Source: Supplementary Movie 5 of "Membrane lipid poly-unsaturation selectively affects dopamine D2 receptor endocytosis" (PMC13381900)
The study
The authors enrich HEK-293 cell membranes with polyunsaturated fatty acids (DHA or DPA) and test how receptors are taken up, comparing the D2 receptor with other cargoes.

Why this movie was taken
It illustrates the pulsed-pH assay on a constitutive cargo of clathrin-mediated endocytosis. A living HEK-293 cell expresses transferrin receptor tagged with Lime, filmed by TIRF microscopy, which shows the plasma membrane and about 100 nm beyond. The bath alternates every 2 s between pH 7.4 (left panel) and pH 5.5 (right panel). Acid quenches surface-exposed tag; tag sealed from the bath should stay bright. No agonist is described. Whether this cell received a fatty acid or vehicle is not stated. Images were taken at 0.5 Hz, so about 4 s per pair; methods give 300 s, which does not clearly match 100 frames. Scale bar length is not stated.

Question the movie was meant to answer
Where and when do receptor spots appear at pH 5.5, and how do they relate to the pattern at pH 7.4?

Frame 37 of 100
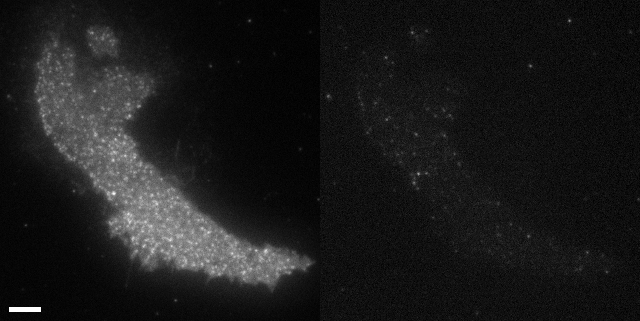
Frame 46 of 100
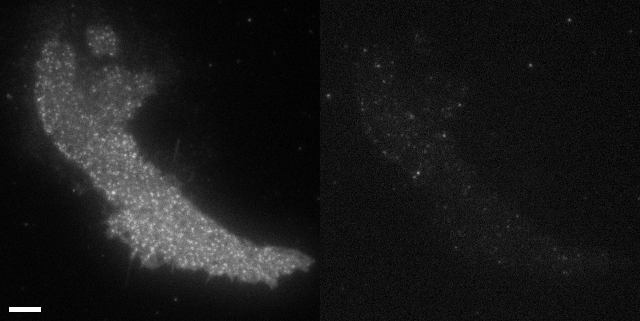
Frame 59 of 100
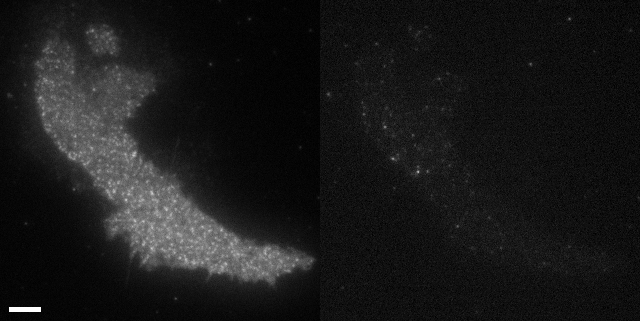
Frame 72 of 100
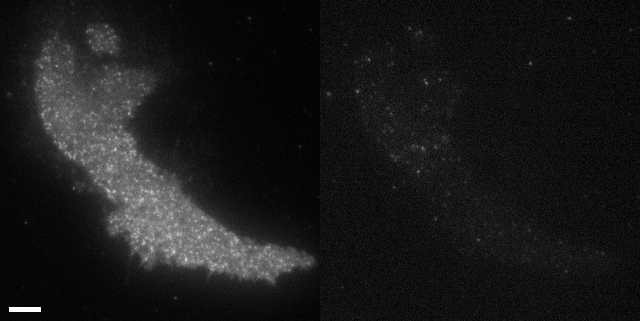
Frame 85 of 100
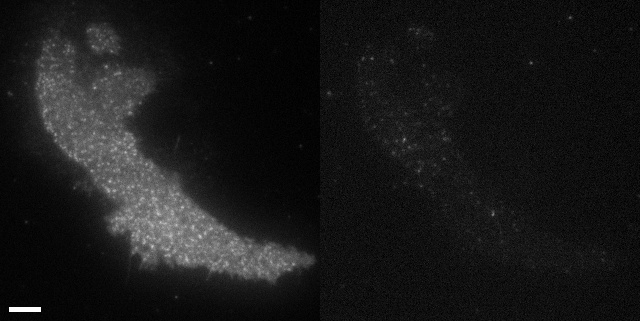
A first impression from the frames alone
One acid-resistant TfR carrier stays beside the membrane for about three quarters of the movie. Frames: the acid-resistant spot appears at frame 27 without a prominent parent cluster, peaks sharply at 34-35, dims by about a third at 72 and is still present at the end, with other spots gathering around it. Bright spots elsewhere typically last about five pairs. Known: endosomes carrying transferrin receptor usually acidify enough to quench a pH-sensitive tag, so minutes of brightness in a sealed compartment need explaining. Inference: it could be a tethered compartment with a nearly neutral lumen, a site repeatedly refilled by new vesicles, or a deep narrow-necked invagination the bath exchanges too slowly to quench within 2 s. The last would look sealed while still connected to the surface.

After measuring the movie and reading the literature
One sealed receptor spot stays minutes beneath membrane
In one filmed cell, one bright acid-resistant spot of transferrin receptor stayed in one place near the membrane for about five minutes while a typical spot lasted about 20 seconds, most likely a parked receptor-carrying compartment, although what keeps it bright was not tested.

Pulses of acid hide receptors that face the bath, so a spot still bright at pH 5.5 holds receptor the acid has not reached. One spot in this cell remains so for minutes. What keeps it bright is untested, and the idea that neighbouring vesicles feed it came out negative. Neighbours were no more common than chance (9, against 6.8 at random local sites), 0 moved toward it, and the one apparent merger, at frames 65-69, was followed by less total light, not more.

The persistence itself is real. With stage drift removed, one track covers frames 27-100, about five minutes, among 603 in-cell tracks with a median life of five pairs (about 20 s). A peak was present in 69 of 74 frames; none of 1,625 nearby control positions exceeded 39. It is not unique: 14 of 603 last at least 40 pairs, one slightly longer, but this is the brightest of them.

The first reader's timeline needs correction. The spot at 27-30 is dim, lies 1.5 px away and nearly disappears at 31, so the secure stretch is 34-100. Brightness jumps at 34-35 but does not peak there; it plateaus, is highest at 55-67, and drops by 31% at 72.

The stated refutations mostly fail. Its position is too constant for scattered short spots, and unlike glass debris it appears mid-movie. A fluorescent granule entering the imaging depth is not excluded. A leaky invagination is disfavoured: partial exchange should raise the pH 7.4 signal relative to pH 5.5, yet the ratio (0.33-0.43) is no higher than debris (0.50-0.67) and resembles two other long spots. Very slow exchange would escape this test.

I favour a sealed receptor compartment that came to rest under the membrane (60%). Its arrival brought more new light at pH 7.4 than 111 short-lived spots did (onset ratio 0.13), which suggests delivery from elsewhere rather than a local pit closing (inference). Fitted brightness rose about 25% while debris faded or stayed flat, but a small move closer to the glass would do that too. A neutral lumen is not shown.

Two other pulsed-pH movies were opened: D2R has one faint long spot, B2AR none.

The paper does not discuss it. Supplementary Fig. 6 shows averages decaying over tens of seconds, and Supplementary Fig. 7, Fig. 7 and Fig. 4 add no such spot. The nearest paper, PMC3062526, shows transient spots and hot spots in the same assay. What remains new is one long-lived example in one cell, so interest is modest.

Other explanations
1. Same-site repeated filling (hotspot or visible vesicles): 12%. For: modest brightening, stepwise onset, published scission hot spots. Against: 0 neighbours moved toward it, neighbour count within chance, no gain after the one apparent merger, no prior pH 7.4 cluster at the settled site, stable position in 69/74 frames.
2. A single endocytic vesicle that stalled without acidifying: 13%. For: near-diffraction-limited size; coats can block acidification (abstract only). Against: peak contrast 63 against a median per-track maximum of 15, no parent cluster, brightening.
3. Narrow-necked invagination open to the bath: 7%. Partial quenching should raise the pH 7.4/5.5 ratio; it is not raised. Exchange much slower than the 4 s cycle is not excluded; a longer acid step is needed and cannot be run here.
4. Non-tag fluorescent granule entering the TIRF field: 8%. Its equal-pH behaviour would look the same. Against only: stepwise changes and similar ratio in two other in-cell spots. Not excluded. Glass debris is unlikely, since it is present from frame 1 and fades steadily.
Drift, focus, duplicated frames and accidental linking are rejected.

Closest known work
NEAREST: PMC3062526 (opened): the same TfR pulsed-pH TIRF assay in 3T3 cells; pH 5.5 spots are transient streaks, lost when they acidify or move, and scission repeats at hot spots. What is left as new: one acid-resistant TfR spot lasting about 5 min at a fixed place, 1 of 603 tracks.
PMC10397212 (opened): peripheral very early endosomes and mention of statically anchored endosomes; no luminal pH or acid pulses.
PMC10400899 (opened): non-acidic vesicles remain visible at pH 5.5, recycling endosomes are acidic and dark; no minutes-long spot in the passages read.
PMC6773865 (opened): TfR-SEP ppH; moving pH 5.5 vesicles in some dynamin-mutant cells.
PMC4571095 (opened): TfR recycling vesicles tethered below the membrane, EGFP tag, no pH test.
PMC10510587 (opened): pH-neutral endocytic vesicles in HeLa-derived cells, other cargo.
PMC13509110 (opened): Lime changes up to 80-fold between pH 5.5 and 7.4.
PMC5935483 (abstract only): clathrin coat blocks synaptic vesicle acidification; a lead only.

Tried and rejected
Resupply by neighbours: tested by counts, direction of motion and two-spot fits, and not supported. My earlier 'gained 49 to 61' figure used a disc that includes neighbours; single-spot fits give about 100 to 125, with the epoch fit of a check giving only 99 to 105. Debris served as positive control for persistence, bleaching and pH-insensitive ratio. The 74-pair track survives three linking rules, although its length relies on joining the 27-30 spot. Tracks starting at frame 1 were set aside as probable debris. Ratios of two dim long spots (3.13, 0.19) were unusable. Two short-lived-onset ratios cannot serve as a sealed standard, because the parent cluster is already bright at pH 7.4. Searches for single-vesicle acidification and static near-membrane endosomes gave no direct match. Cannot be run here: ammonium pulse, longer acid step, markers.

